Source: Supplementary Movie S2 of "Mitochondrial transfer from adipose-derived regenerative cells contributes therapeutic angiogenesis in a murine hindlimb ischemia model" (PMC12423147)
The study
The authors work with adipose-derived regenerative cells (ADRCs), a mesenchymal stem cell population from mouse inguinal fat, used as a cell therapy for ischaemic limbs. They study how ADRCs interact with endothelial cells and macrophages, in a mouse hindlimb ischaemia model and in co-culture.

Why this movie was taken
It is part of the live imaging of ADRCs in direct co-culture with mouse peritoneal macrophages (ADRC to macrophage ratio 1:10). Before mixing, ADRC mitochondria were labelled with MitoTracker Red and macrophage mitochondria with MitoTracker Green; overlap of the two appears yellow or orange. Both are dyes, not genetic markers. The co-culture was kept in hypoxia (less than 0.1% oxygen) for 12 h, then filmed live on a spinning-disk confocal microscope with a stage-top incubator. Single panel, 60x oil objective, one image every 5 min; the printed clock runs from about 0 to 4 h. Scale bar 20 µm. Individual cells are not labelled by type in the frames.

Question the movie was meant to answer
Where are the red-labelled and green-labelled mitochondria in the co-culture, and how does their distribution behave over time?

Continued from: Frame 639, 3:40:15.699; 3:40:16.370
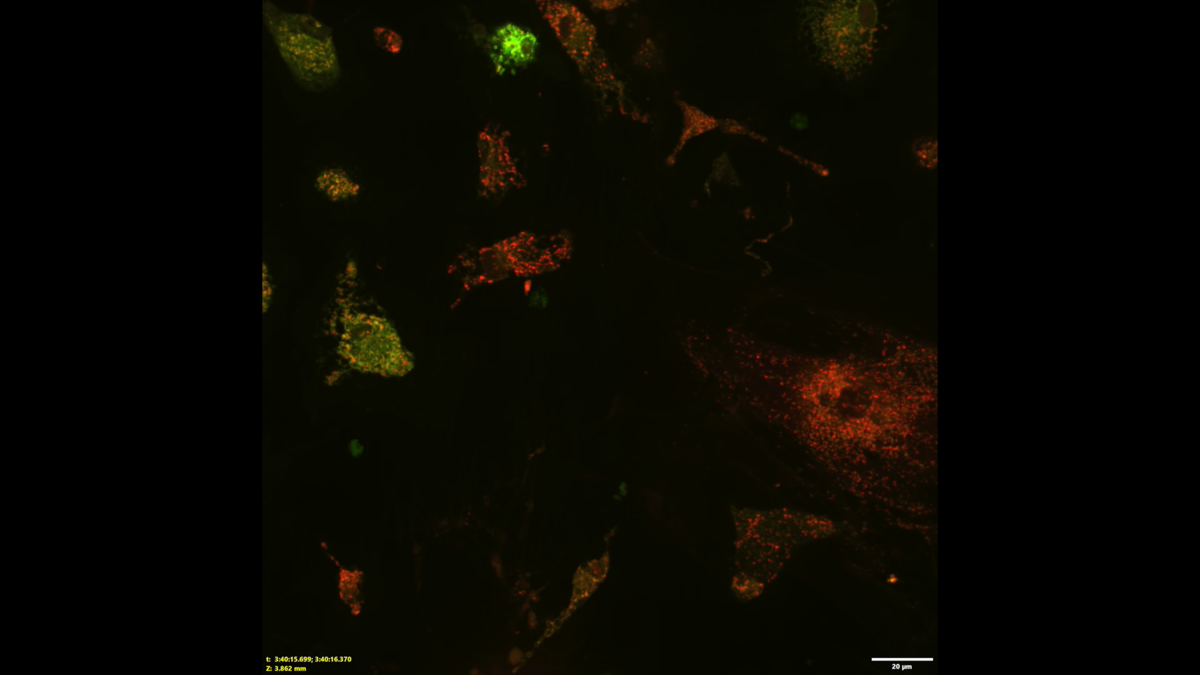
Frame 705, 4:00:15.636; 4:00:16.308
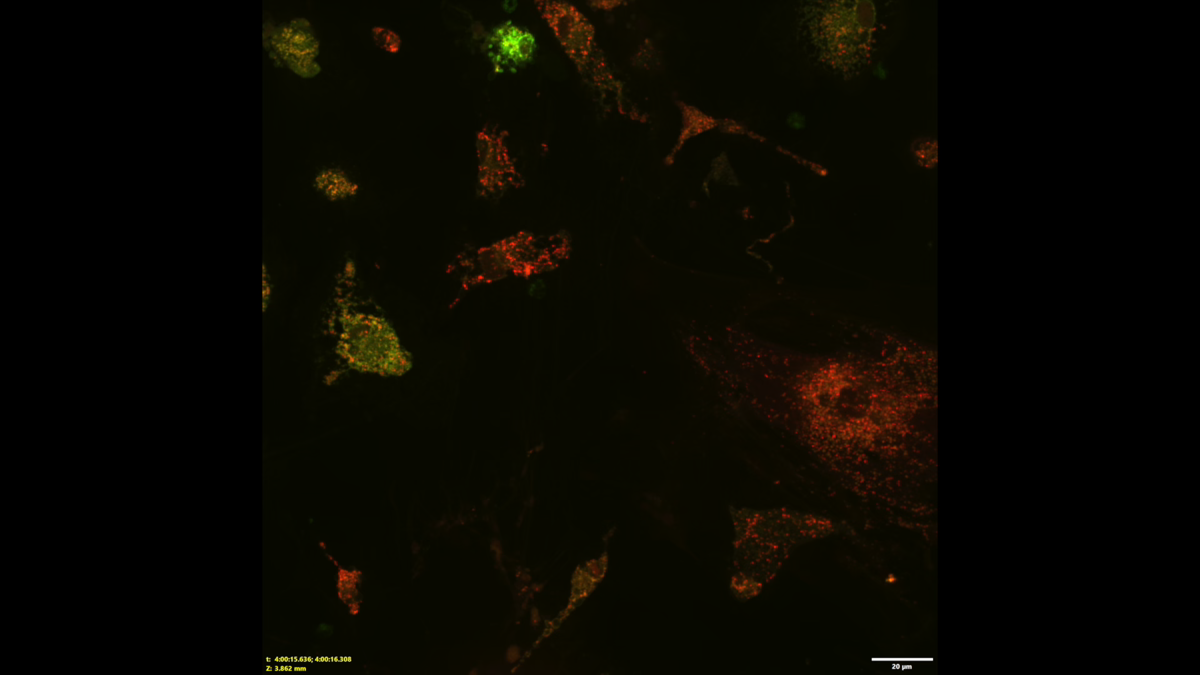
The free MitoTracker Red fragment joins the outline of the dead network cell: it is still sliding inward at 3:45, moves about another 1-2 µm by 3:50, and then stays. The host's own puncta remain fixed, so pull from a recoiling tether or an unseen neighbour is more likely than uptake. Overlap is also not fusion, and both carry the same dye. The small MitoTracker Green-positive body remains just outside.

The double-labelled cell in the top-left corner rounds up again, drawing its inner margin back about 6 µm and pushing out smooth lobes. Its cortex is probably still contractile, though the lobes could be stress blebs as well as motile protrusions.

A faint MitoTracker Green-positive body appears successively along a nearly straight diagonal from 3:45 to 4:00. If it is one cell, it covers about 150 µm at 10 µm/min, too fast for typical macrophage crawling and suggesting a fast leukocyte or a loose body carried by flow.

The strands at the lower edge remain clumped and still. The large ADRC-like cell keeps its mitochondria. Across four hours, double labelling persists, but no transfer is directly seen.

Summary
ADRCs and macrophages share a culture after 12 h near anoxia, each population's mitochondria having been dye-labelled before mixing. Many cells already hold both dyes at 0:00, so any exchange mostly preceded filming. What follows is mainly loss of adhesion and cell failure. A broad ADRC-like cell collapses out of view by 0:15. The contact marked by the arrow thins to a junction by 0:35 and parts by 0:50 as its lower cell recoils. A roughly 130 µm process carrying both dyes tightens, then breaks at about 1:20-1:25 near both ends. Between 1:30 and 2:05 a network cell, a triangular cell and a three-armed cell lose diffuse signal; by then most cells in the field, including several double-labelled ones, hold their mitochondria almost motionless, suggesting death. Another double-labelled cell collapses abruptly at 2:55. From about 1:40 thin strands carrying MitoTracker Red puncta grow into the emptied area, then stall and clump after 3:20. Some cells endure: one double-labelled cell rounds, re-elongates and rounds again between 3:10 and 4:00, and the large ADRC-like cell keeps its perinuclear MitoTracker Red mitochondria, with a thinning periphery.

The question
The movie answers this partly. It shows location well: MitoTracker Red dominates broad ADRC-like cells, MitoTracker Green dominates one compact cell, and several others carry both dyes around the nucleus (0:00, 0:35). Both dyes also lie along the long process. Over time, double labelling persists while its balance shifts, toward Green in several cells by about 2:05 and partly back by 3:10–4:00, as signals fade unequally; in some Red-rich cells Green rises outright before it falls. No mitochondrion is seen crossing between cells, including at the arrowed contact (0:35). Double label may reflect earlier transfer, engulfed material, leaked dye or overlap. In other work, red blood cells, which lack mitochondria, passed both MitoTracker Red and Green to recipient cells, and the Red dye then looked mitochondrial (PMC10917768), so these dyes alone cannot prove transfer. Unmarked cell types and 5 min sampling leave the source and direction of exchange unresolved.

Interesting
1. The long process behaves as an anchored tether: it straightens, then breaks, leaving a stub on the spindle cell and another on its triangular tip, with a slack piece between. It could be a failing nanotube or a retraction fibre. I am confident about the tension, not its identity. Membrane, actin and tubulin markers, continuity tests and laser cutting would help.

2. Mitochondria freeze in most cells by about 2:05, while those of the large ADRC-like cell and the top-left cell keep moving. In the companion endothelial co-culture movie, ADRC mitochondria stay networked and most cells stay spread for four hours, so the failure is not general to this kind of experiment. Unequal tolerance of hypoxia, reoxygenation or light could explain it. Death is likely, the cause unknown. A death dye, a potential sensor, lineage markers, and normoxic and low-light controls would separate these.

3. A MitoTracker Green-positive body travels over 60 µm to a dead-looking cell and stays (2:20–3:15), while a MitoTracker Red fragment slides about 40 µm to the same cell, mostly slowing, and joins its outline by 3:50. Both cross the area left by the collapsed ADRC-like cell, so its retraction fibres may serve as a track or as a recoiling tether, and a phagocyte may be inspecting remains. Confidence is low. Faster 3D imaging with macrophage and membrane markers could show whether crawling, drift or engulfment is responsible.

